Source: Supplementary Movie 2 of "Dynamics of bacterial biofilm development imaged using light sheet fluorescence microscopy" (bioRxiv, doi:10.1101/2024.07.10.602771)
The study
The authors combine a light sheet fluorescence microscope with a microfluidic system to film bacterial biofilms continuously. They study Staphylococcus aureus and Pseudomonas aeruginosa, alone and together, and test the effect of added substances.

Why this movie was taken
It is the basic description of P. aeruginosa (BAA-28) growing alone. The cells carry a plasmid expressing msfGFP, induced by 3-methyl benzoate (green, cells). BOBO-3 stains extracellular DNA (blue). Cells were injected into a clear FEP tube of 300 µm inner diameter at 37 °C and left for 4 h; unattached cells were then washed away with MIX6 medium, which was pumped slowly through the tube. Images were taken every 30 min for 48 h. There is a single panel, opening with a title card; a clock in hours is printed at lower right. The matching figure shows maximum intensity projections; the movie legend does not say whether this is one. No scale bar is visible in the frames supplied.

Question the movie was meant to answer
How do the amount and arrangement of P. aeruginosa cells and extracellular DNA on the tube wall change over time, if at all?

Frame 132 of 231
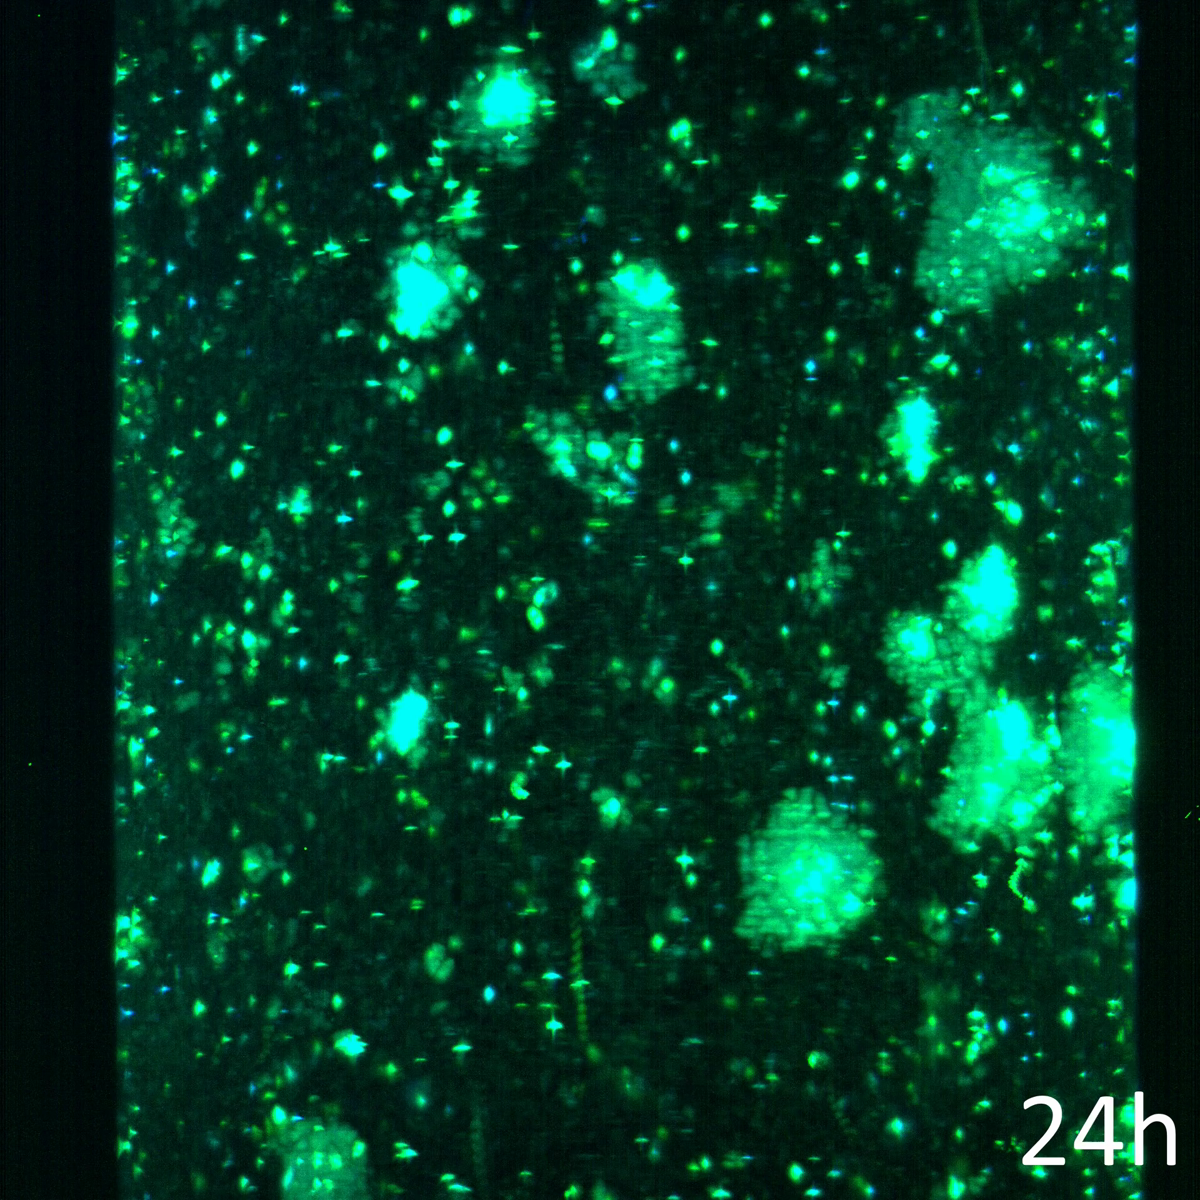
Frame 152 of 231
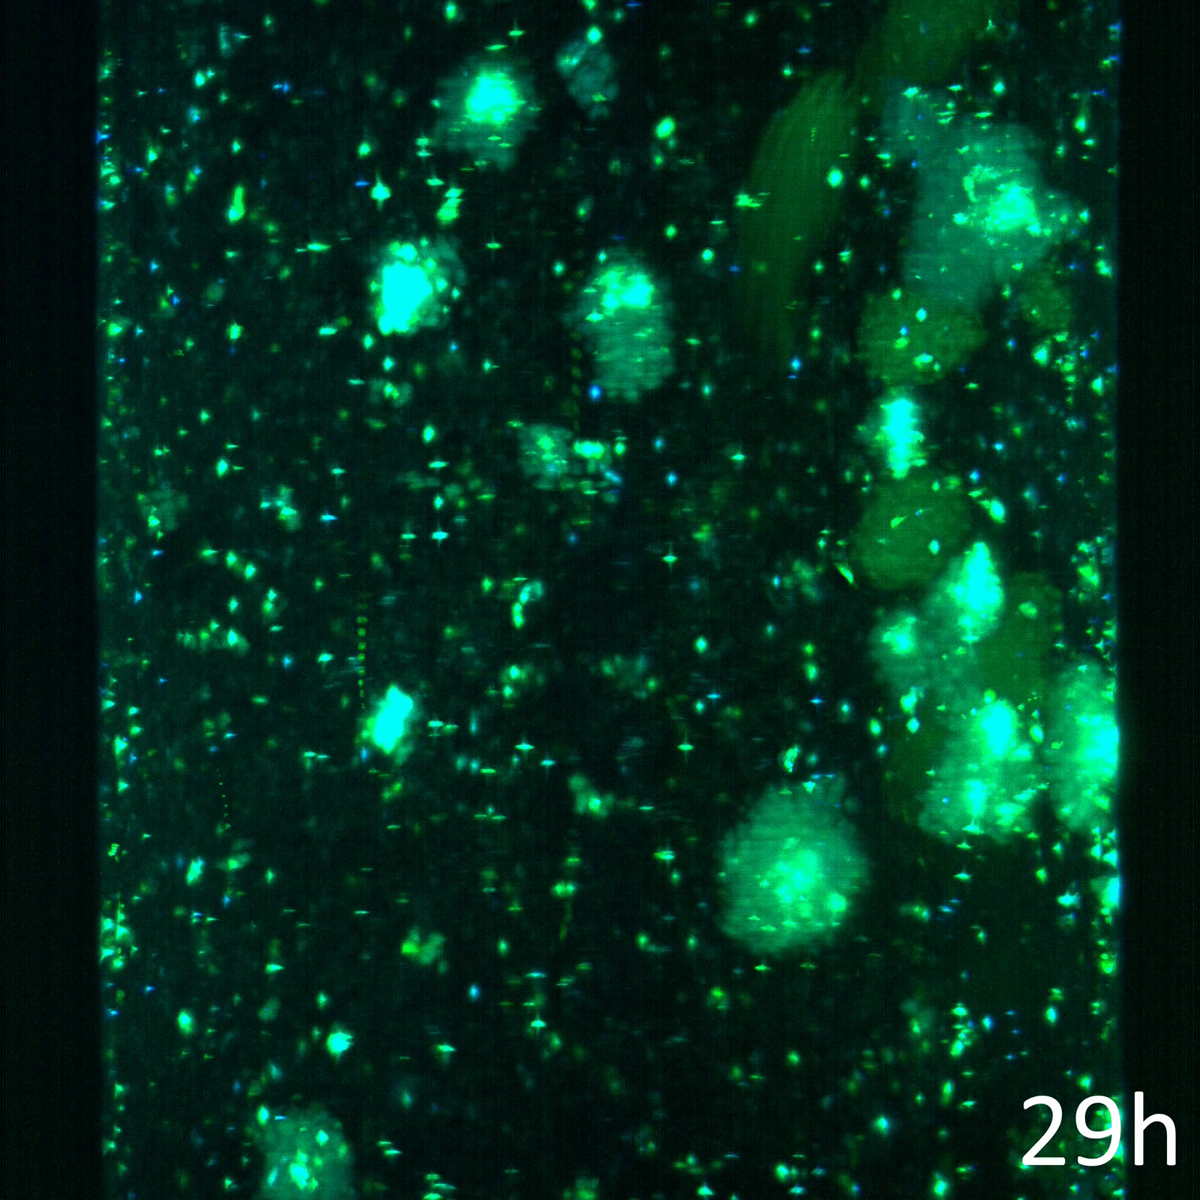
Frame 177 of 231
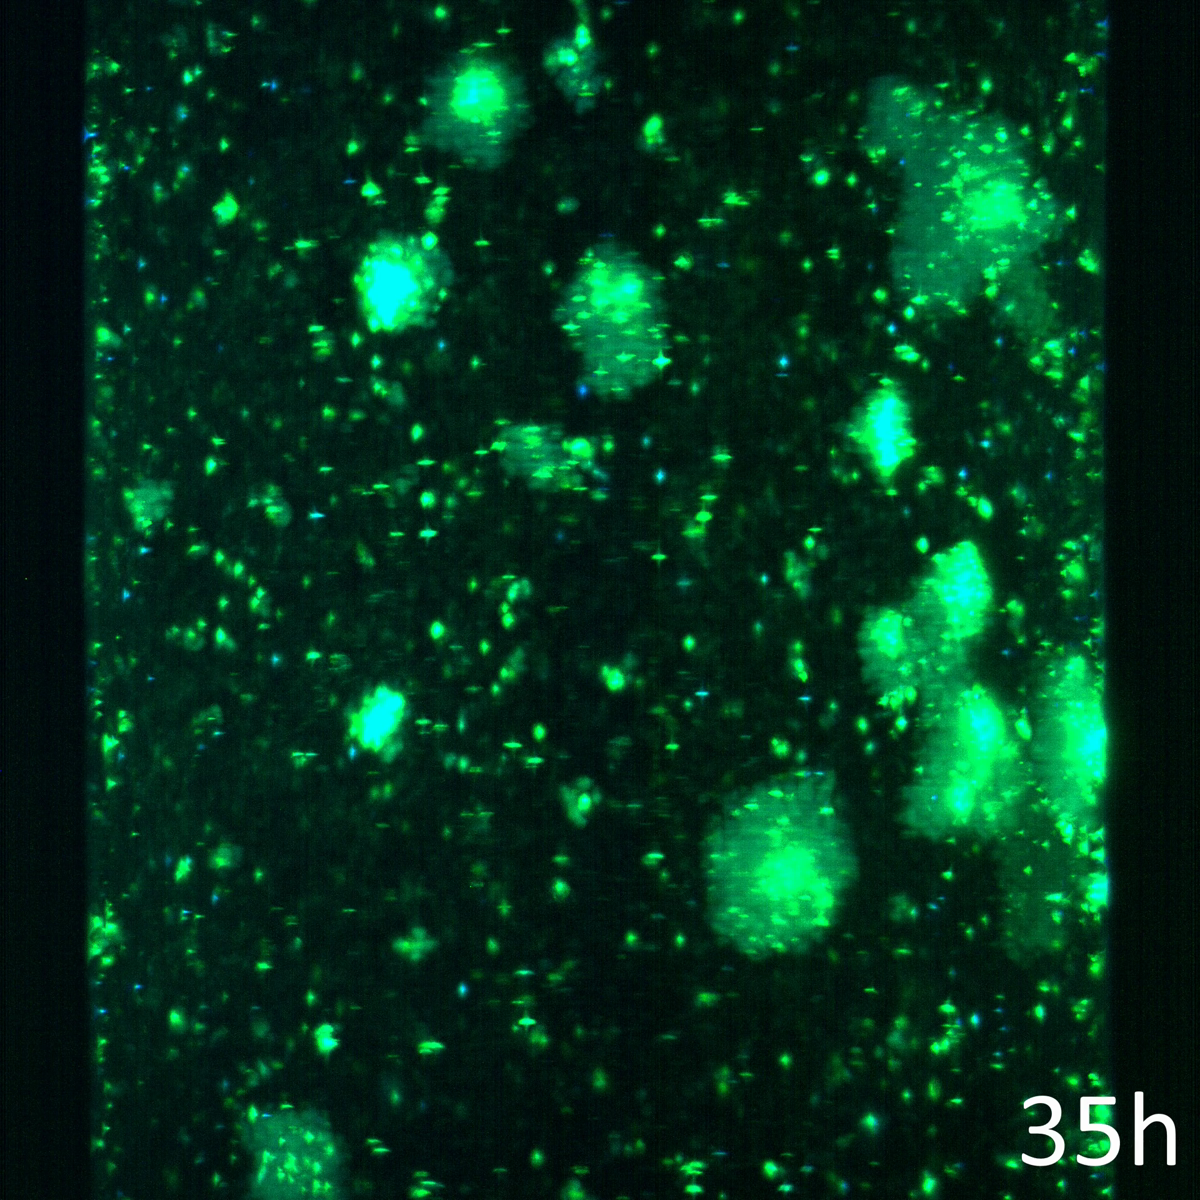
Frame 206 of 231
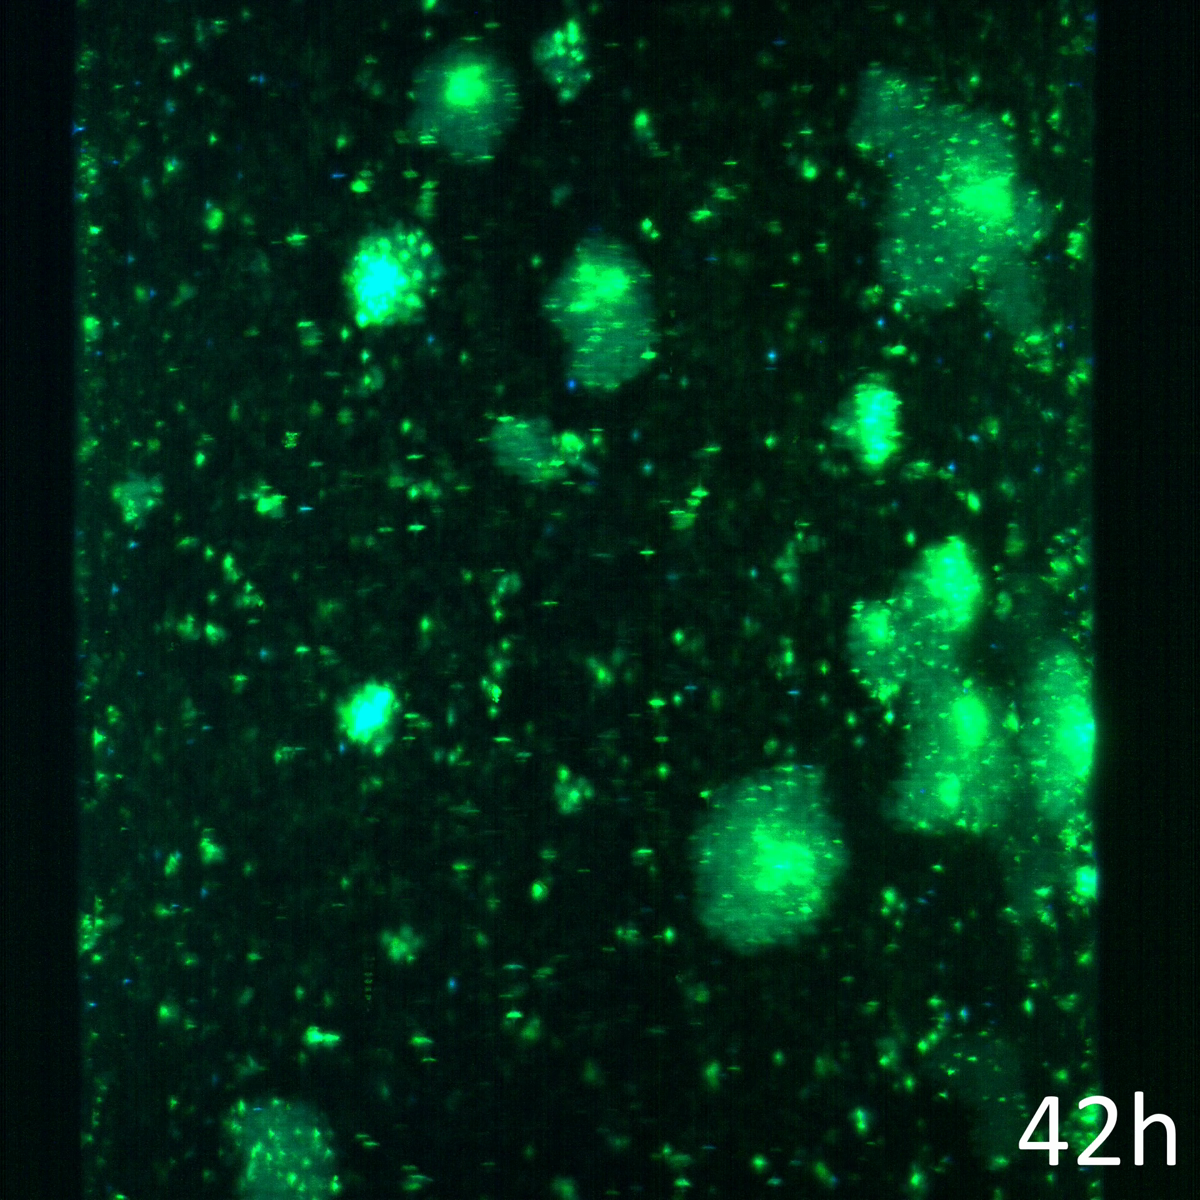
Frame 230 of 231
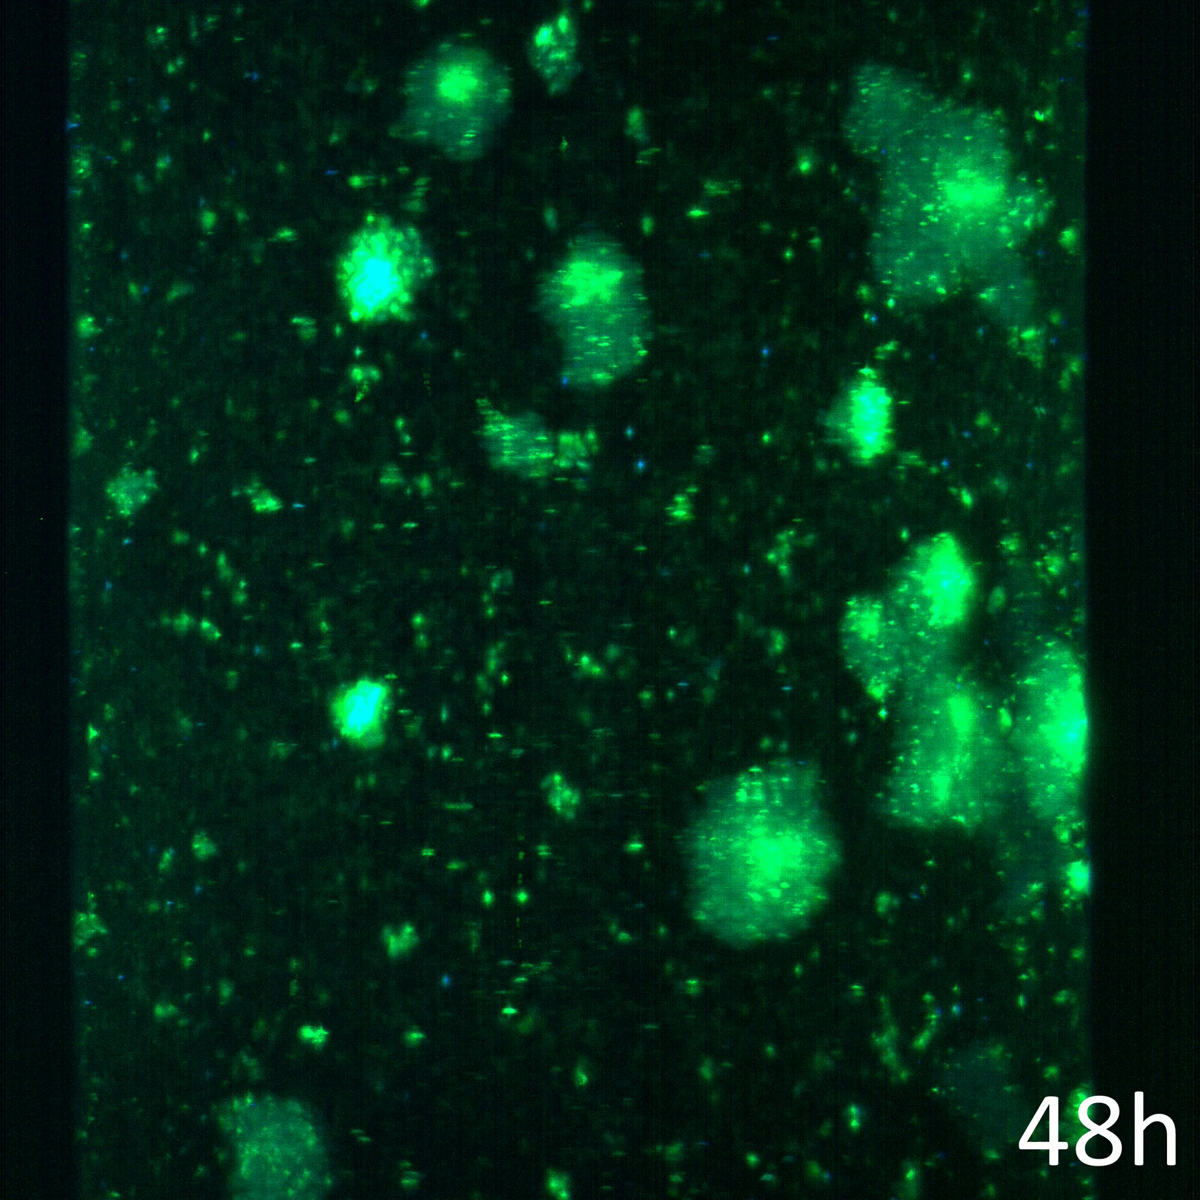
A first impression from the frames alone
Colony lobes, the 23 h tail and lodged flocs mostly point the same way along the tube, suggesting capture in the wake of existing colonies. Seen: at least two colonies have a dense core at one axial end and a paler granular lobe toward the clock end. The ribbed tail at 23 h runs from wall specks in the same direction. The floc left from 29 h sits at the clock-ward edge of the large side colony, and the one at 33 h lies just clock-ward of the joined colonies. Inference: if the medium flows toward the clock end, these are sheltered wakes where loose cells or matrix lodge, so early colonies would template where later biomass collects. The flow direction is not stated, few sites are involved, and the large side colony also extends the opposite way.

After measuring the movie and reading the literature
Drifting bacterial clumps lodge around existing colonies
Pale clumps of bacteria drifting through a tube came to rest on both sides of existing colonies (two clearly on the side toward the clock, two clearly on the other), and colony shapes show no reliable common direction, so the proposed sheltered wakes are not supported.

The deciding tests, a known flow direction and a flow reversal, cannot be run from this movie. The test that can be run, counting lodgings and lobes by direction, came out against the wake idea.

The flocs are real. From 27 to 33 h pale green clumps pass along the right-hand wall. One lodges on the clock side of the large side colony at 29 h and is still there at 49 h, slowly dimming; another settles clock-side of the joined colonies at 33 h and has mostly gone by 37 h. But a patch also stayed for about 2 h on the opposite side of the edge colony, a fainter one appeared there from 40 h, and others rested between colonies. Counting all tracks of at least two time points and merging fragments gives 2 clock-side, 2 opposite, 3 with colonies on both sides and 1 beside none. Only the single longest stay favours the clock side. This corrects my earlier view that all long stays did.

The lobes are real for a minority. Four of 14 colony windows have a core stably offset toward the top; at 24 h 10 of 14 lean clockward, which chance gives readily (p about 0.18). Automatic segmentation gives 9/17 and 7/11 in this stretch, and movies 3 and 4 show no direction. The lobes of three clear cases did not keep growing from 24 to 48 h, so capture building a lobe was not seen; their origin is untested.

The tail exists at one time point, after which the view moves. Moving objects leave ribbed tracks during a z-scan elsewhere in this movie; a tethered filament is also possible. It supports neither reading.

Whether clockward is downstream is inferred only. Fig. 1 draws medium descending the imaged limb, and movie 3 clusters slump the same way, through flow or gravity. At 11 µm/s the Reynolds number is about 0.003 by my calculation, so an ordinary separated wake is not expected. Contact and adhesion on either side is the simplest account, but was not tested.

I found none of this in the paper's text; Figs. 4 and 5 show the lobed colonies, some already present at 23 h. Leeward attachment of single P. aeruginosa cells is published with controlled flow (PMC7275075), as is capture by biofilm pillars (PMC11735801). What remains is a few floc residence times from one tube stretch. A useful experiment would reverse the flow, separately invert the tube, and time each floc's stay.

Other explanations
1. Sheltered downstream wake, as proposed (about 7%). The tests it needs (flow direction, flow reversal, tracers) cannot be run here. For: floc a; four stable clock-side lobes; Fig. 1 draws inflow descending the imaged limb. Against: top-side lodging as often as clock-side; no common lobe direction; no lobe growth; at 11 µm/s in 300 µm the Reynolds number is about 0.003 by my calculation, so flow round a bump is nearly fore-aft symmetric.
2. Gravity in a vertically hung tube (about 10%). For: tube drawn hanging, movie 3 slump; my Stokes estimate lets a 20 µm floc settle about as fast as this flow. Against: top-side lodging needs no less explaining, unless colonies act as ledges. Frame orientation is not stated; the movie cannot separate it from flow.
3. Projection or z-scan artefact (about 13%; higher for the tail). For: ribs at 27 and 33 h are repeated images of moving objects; front and back walls overlap in projection, so "beside a colony" may be false for some flocs. Against: floc a fixed for 20 h. The 23 h tail could equally be a tethered filament, as it starts at specks already present; untested.

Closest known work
Nearest: PMC7275075 (opened; Secchi et al. 2020): motile P. aeruginosa attach on the leeward side of pillars and past apexes; non-motile cells windward. Same: species, flow past a projection decides attachment. Differs: single swimming cells, pillars, known flow; this movie has flocs, colonies, unknown flow direction and no leeward preference in the count.
PMC11735801 (opened): B. subtilis leaning-pillar microcolonies with downstream streamers; secondary flow enhances capture of floating material at the tip. Same: colonies capture floating matter. Differs: species, far higher shear (0.068-0.67 Pa), measured direction.
PMC4895183 (opened): P. putida in tubes, biomass trapped at narrowings. Differs: Re 1-4, geometry-driven.
PMC6637047 (opened): S. aureus agglomerations seen for one or two frames then carried downstream, or rolling. Same: transient unanchored aggregates. Differs: species, shear, no side-of-colony count.
PMC5974025 (search opening only): Acinetobacter clumps settle by gravity in flow cells.
Left as new: only residence times of P. aeruginosa flocs beside colonies at very slow flow, at one tube stretch.

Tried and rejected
My own first reading, that every stay beyond about 1.5 h is clock-side: contradicted by the systematic count and the view, and withdrawn. Registering frame 127 onto 132: the apparent match in a check failed in a check. Rib spacing of the tail as a speed or direction gauge: no stable period; the untailed control gave similar peaks. Colony creep as a flow gauge: none clockward. Movie 3 slump gives "down" but cannot separate flow from gravity or prove the same mounting. A first floc count over the whole field caught moving cell clusters and streaks and was narrowed. Automatic segmentation merges adjacent colonies and parked flocs, so fixed windows were used as well.

